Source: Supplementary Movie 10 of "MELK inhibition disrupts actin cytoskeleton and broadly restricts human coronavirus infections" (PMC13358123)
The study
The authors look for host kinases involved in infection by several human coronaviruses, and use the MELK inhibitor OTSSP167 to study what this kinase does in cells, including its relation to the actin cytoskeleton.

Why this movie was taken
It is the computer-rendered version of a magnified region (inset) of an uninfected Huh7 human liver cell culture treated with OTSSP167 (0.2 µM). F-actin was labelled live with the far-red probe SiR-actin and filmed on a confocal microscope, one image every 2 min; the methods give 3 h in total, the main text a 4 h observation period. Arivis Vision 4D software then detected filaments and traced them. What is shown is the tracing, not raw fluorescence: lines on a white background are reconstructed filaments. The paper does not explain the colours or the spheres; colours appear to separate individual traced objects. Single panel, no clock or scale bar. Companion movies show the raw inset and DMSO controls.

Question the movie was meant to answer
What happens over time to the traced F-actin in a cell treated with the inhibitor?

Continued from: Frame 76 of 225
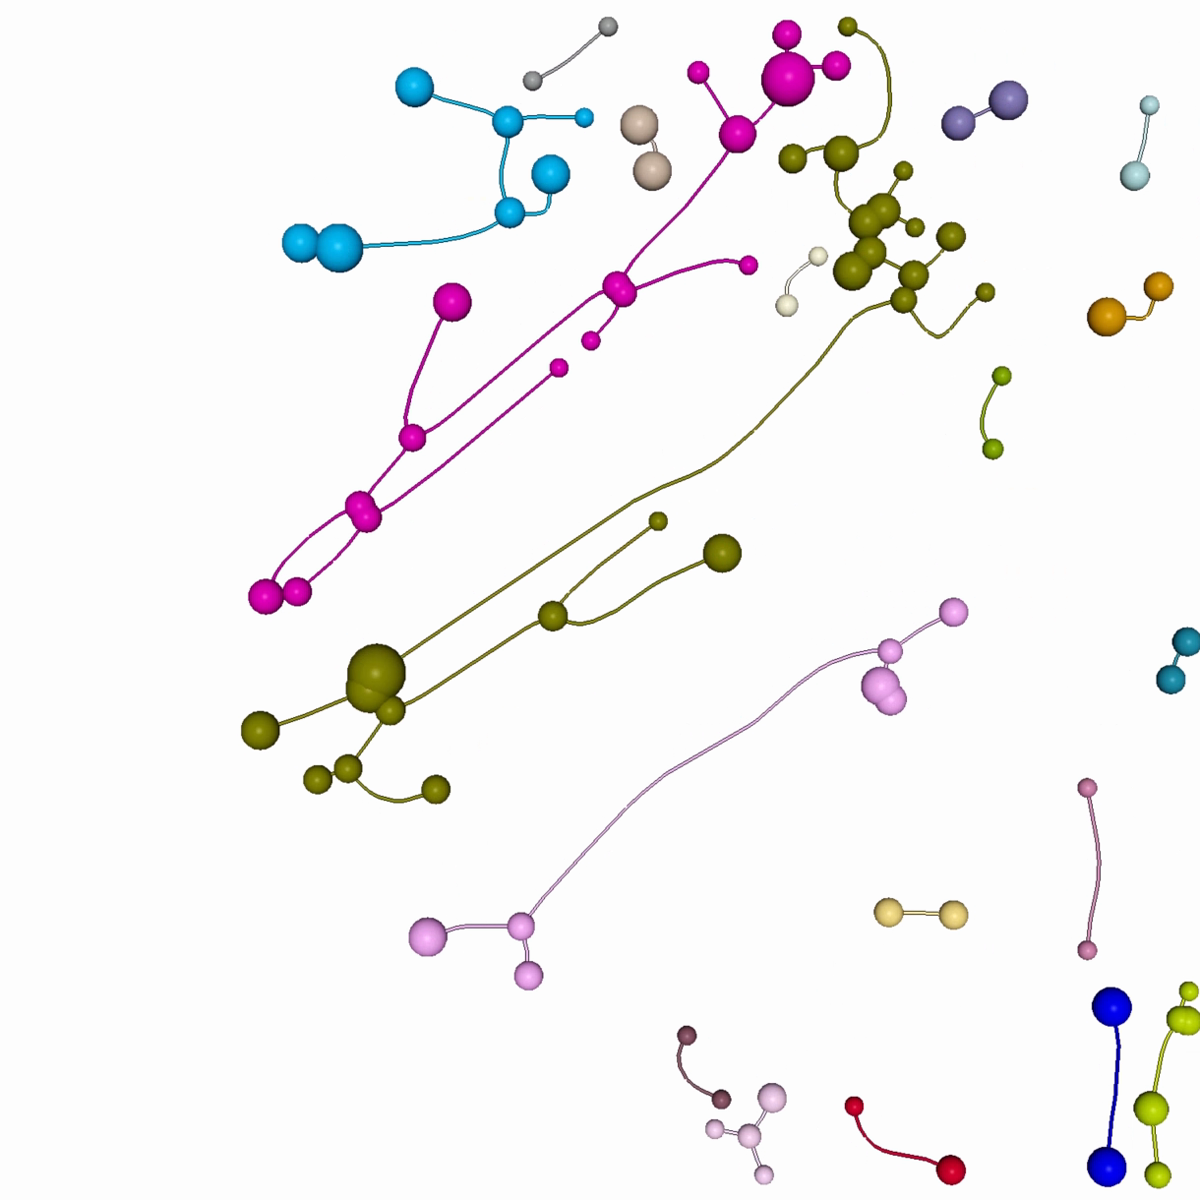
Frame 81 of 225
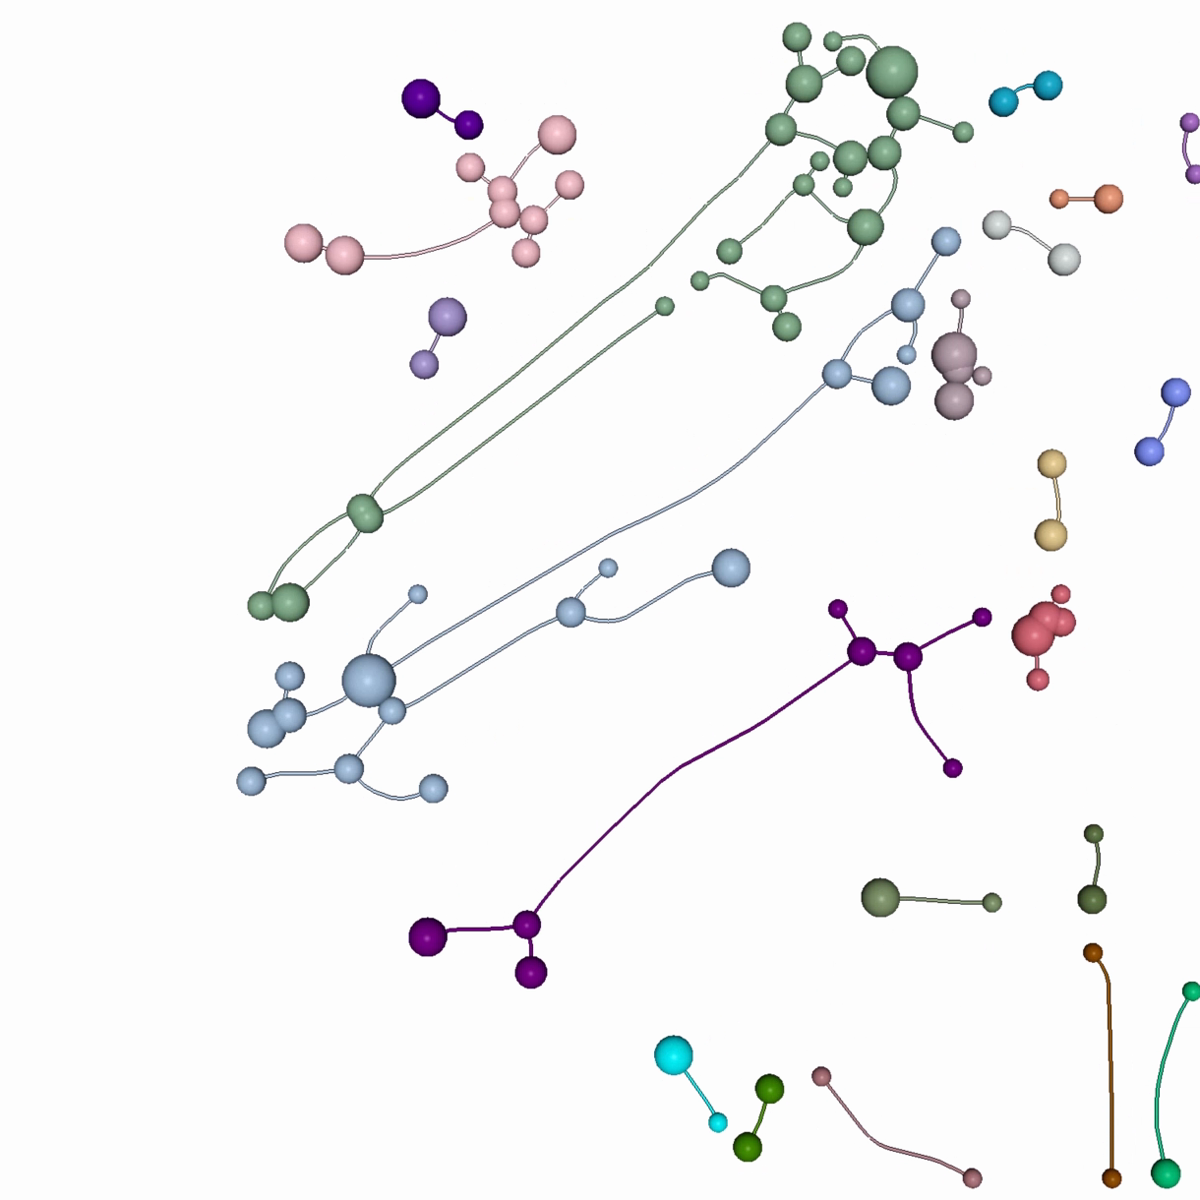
The central actin hub trades one partner for the other: it lets go of the lower left pair and takes up the upper pair. Both switches come early and last through the interval, so the inward path I reported for the lower pair was short-lived. That pair now ends in a small fork of its own, close to where it used to join.

The hub's compact core then opens into a looser branched web, leaving a separate small cluster beside it. The raw companion shows the bright central column losing much of its intensity around this time, while the left bundles and the cell interior stay as bright as before. A local loss or loosening of packed actin is therefore likely, by disassembly, unbundling or movement out of focus, and fainter actin in the column would also be traced as looser branches.

The long left bundles outlast this rewiring. The lowest one breaks briefly and is whole again along the same line, and the upper pair's outer cross-link also vanishes and returns, which looks like dim actin near the detection limit. Outer ends stay nearly fixed, while the long descending bundle on the right remains untraced. The junctions are thus far more labile than the bundles, but a role for OTSSP167 remains unproven.

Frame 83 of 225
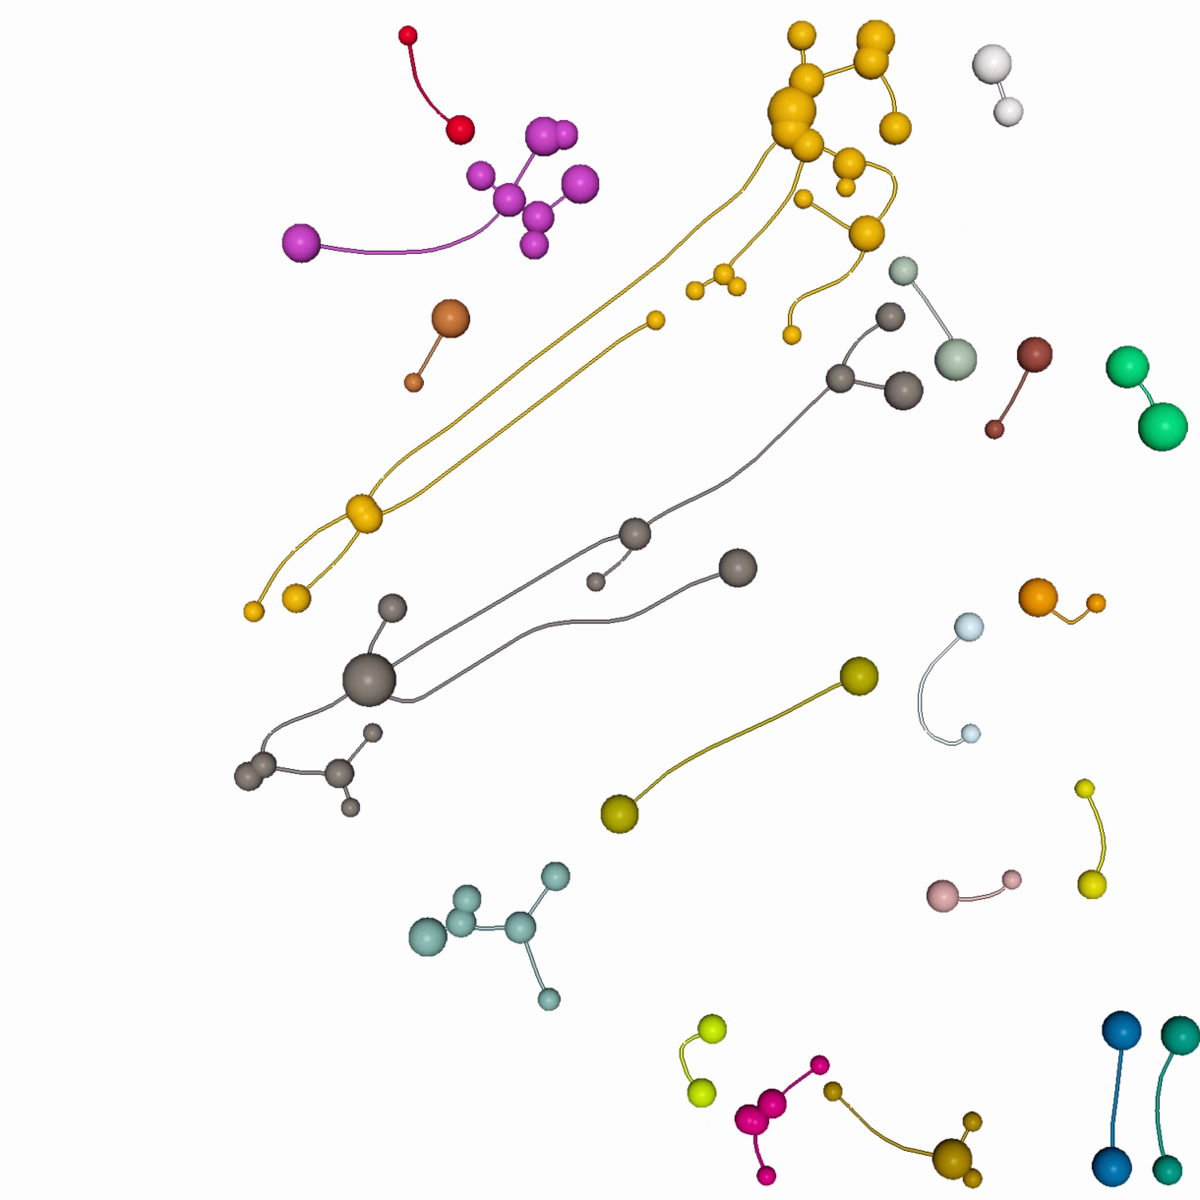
The actin bundles mostly hold, but the lowest long one on the left is interrupted again. Its middle stretch keeps the old line yet is detached from the outer cluster, and its inner fork is gone, with a separate curved trace left nearby. Earlier gaps closed along the same path, so local thinning below detection is likelier than wholesale loss, though severing could look the same.

Between the lower pair, a short spur that branched from one member now branches from the other. It may be a thin cross-bridge of which only part is traced each time. The pair itself stays intact.

The upper pair remains tied to the hub, whose inner strand now reaches toward the free end of the second member, hinting at a dim continuation between them. The change is so brief that it mainly shows weak links being traced differently, and says nothing new about OTSSP167.

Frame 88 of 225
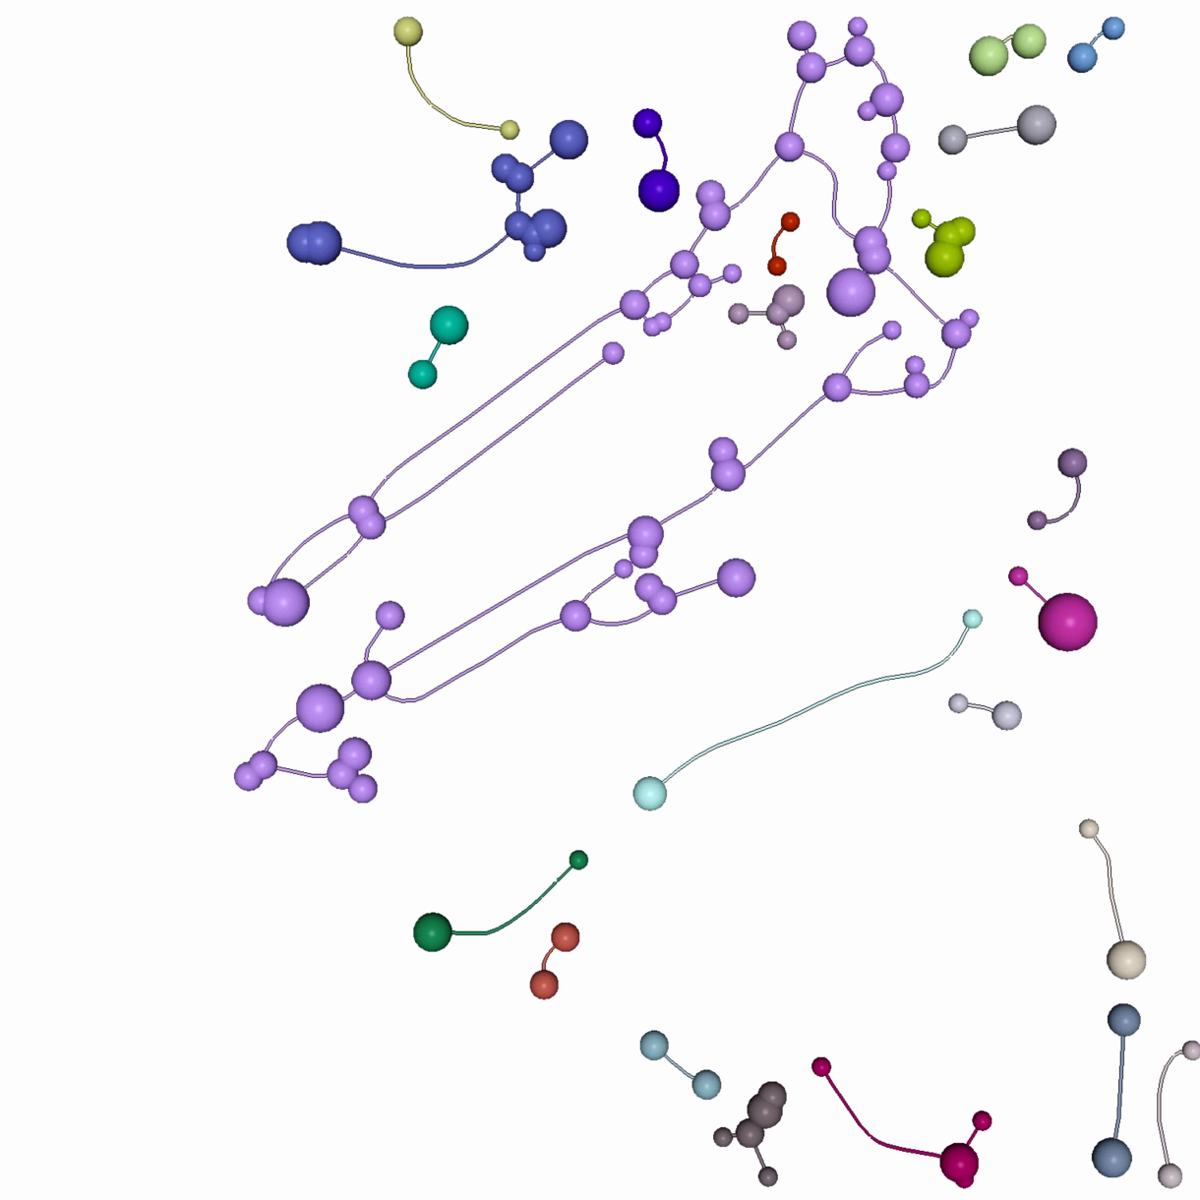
The actin network regains a path through its centre, so that both left-hand pairs are now tied to the hub. This corrects my idea that the hub swaps one pair for the other: it can hold both. The lower pair first rejoins through a chain of short links from the hub. By the end that chain has given way to a route on its outer side, close to where an isolated segment lay before. That segment was therefore probably part of a dim bundle, later reinforced by cross-linking or new polymerisation, or just bright enough to trace.

The spur between the lower pair briefly spans both members, then nearly does so, which supports a thin cross-bridge. The hub's inner strand is lost, and a small branch on the first upper bundle now points toward the second's free end.

The lowest bundle is traced progressively farther inward, while its outer gap persists. The right descending bundle stays absent. The treated cell can still rebuild or reveal links, though inhibitor effects remain untested.

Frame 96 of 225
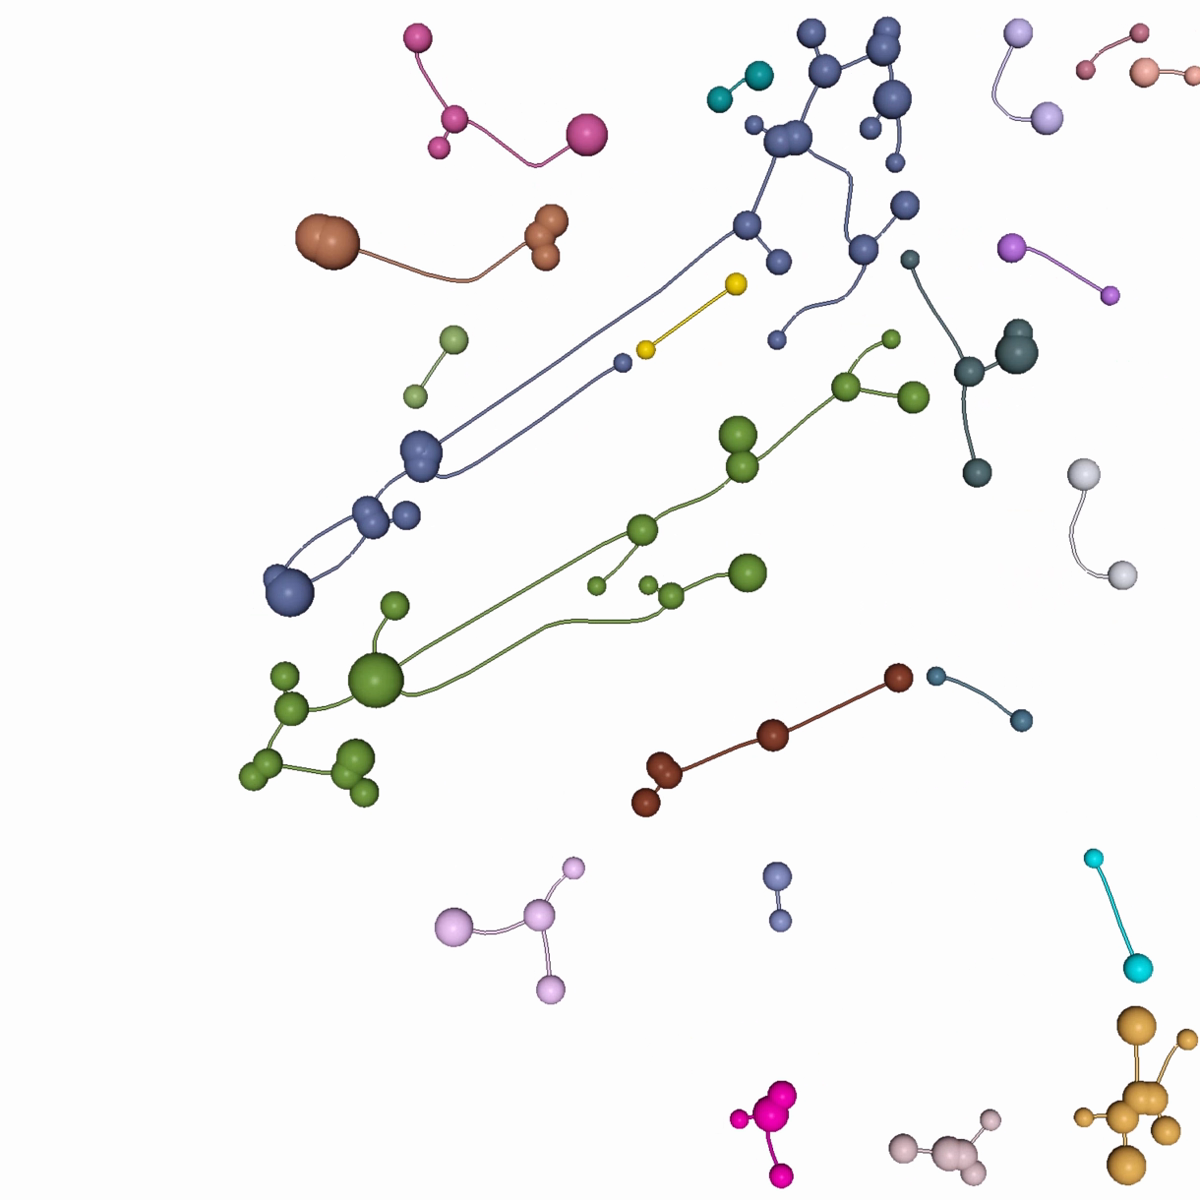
The actin network splits again into two systems, with the lower left pair cut off from the hub while the upper pair stays attached. Before parting, the lower pair briefly trades its outer route for a direct inner one. The outer route then reattaches only at its lower end, reaching toward the hub without touching it, and finally stands alone. Several thin, alternative links therefore probably lie in this gap, with severing, cross-linker turnover or dimming deciding which are traced.

A straight segment now persists just beyond the free inner end of the second upper bundle and in line with it, strengthening my idea of a dim continuation toward the hub. At the end, that pair joins farther inward, possibly through zippering, but this is too brief to establish.

The lowest bundle keeps its course, yet its outer gap outlasts earlier ones, so lasting local loss is now more plausible. The right descending bundle remains absent. Bundles still outlive their connections, but this cannot be attributed to OTSSP167 without the control.

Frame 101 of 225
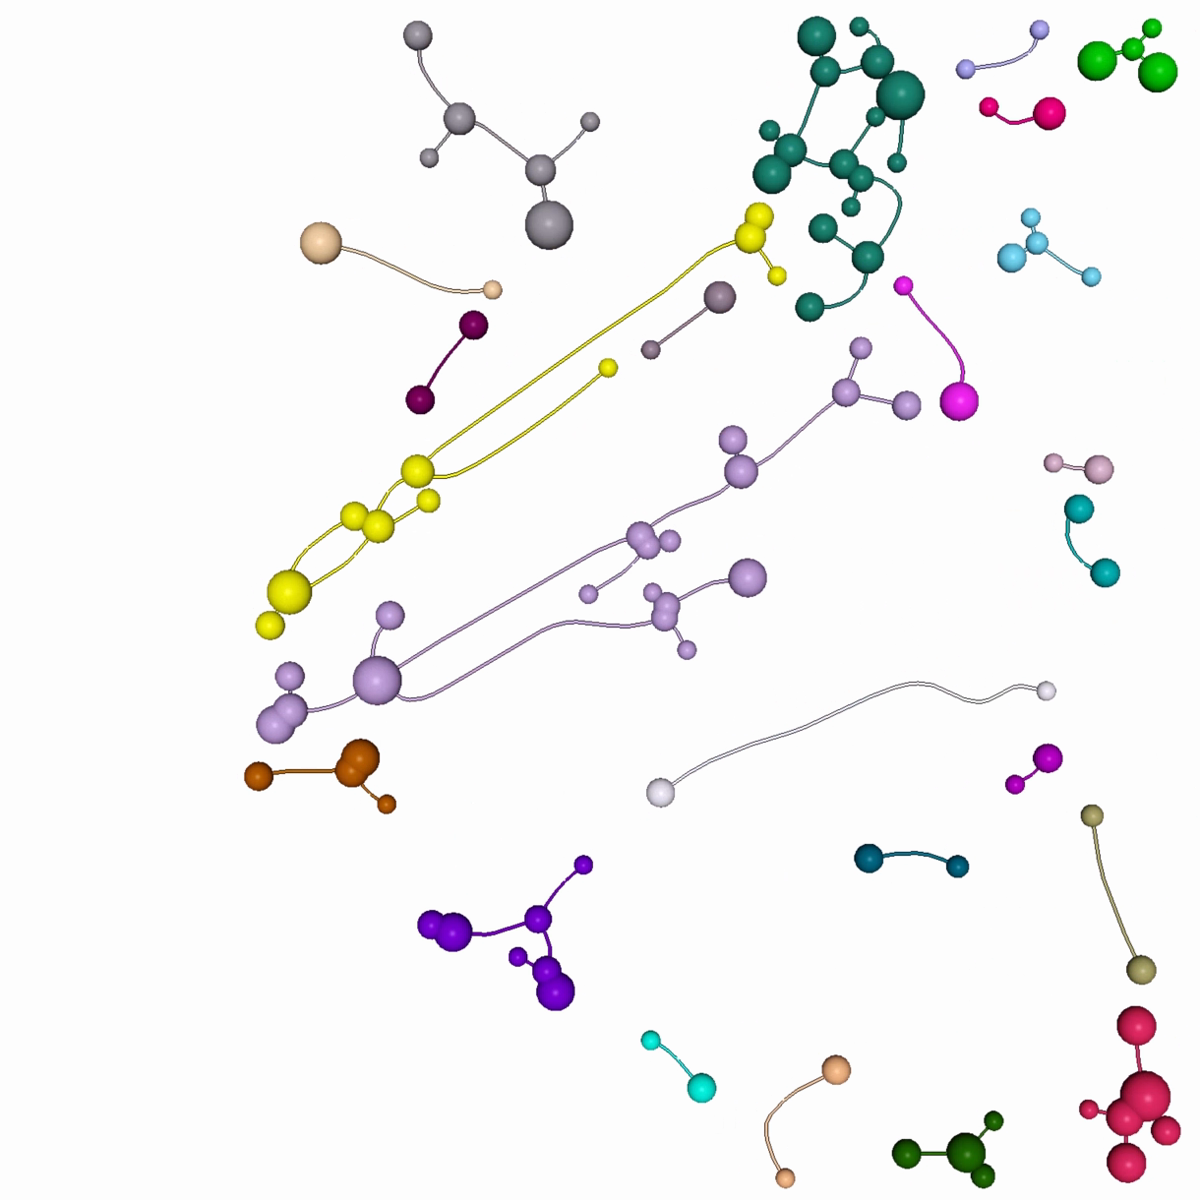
The actin network parts into three systems, as the upper left pair now also loses its traced link to the hub. That link still holds midway and breaks only at the end, leaving the two sides facing each other across a very short gap. Neither side visibly recoils, so dimming of a thin link is at least as likely as a cut under tension. The lower pair stays detached from the hub and finally loses its outer cluster too, although the cluster itself stays in place.

The lowest bundle does the opposite: it fuses with the segment beyond its inner end into one longer path, supporting a dim continuation there, strengthened by bundling or polymerisation. Its outer gap remains.

The upper pair's meeting point shifts outward and then returns, so the zippering I suggested is doubtful; closely spaced, poorly resolved bundles explain it better. Long bundles again outlast their connections, with no new evidence on OTSSP167 itself.

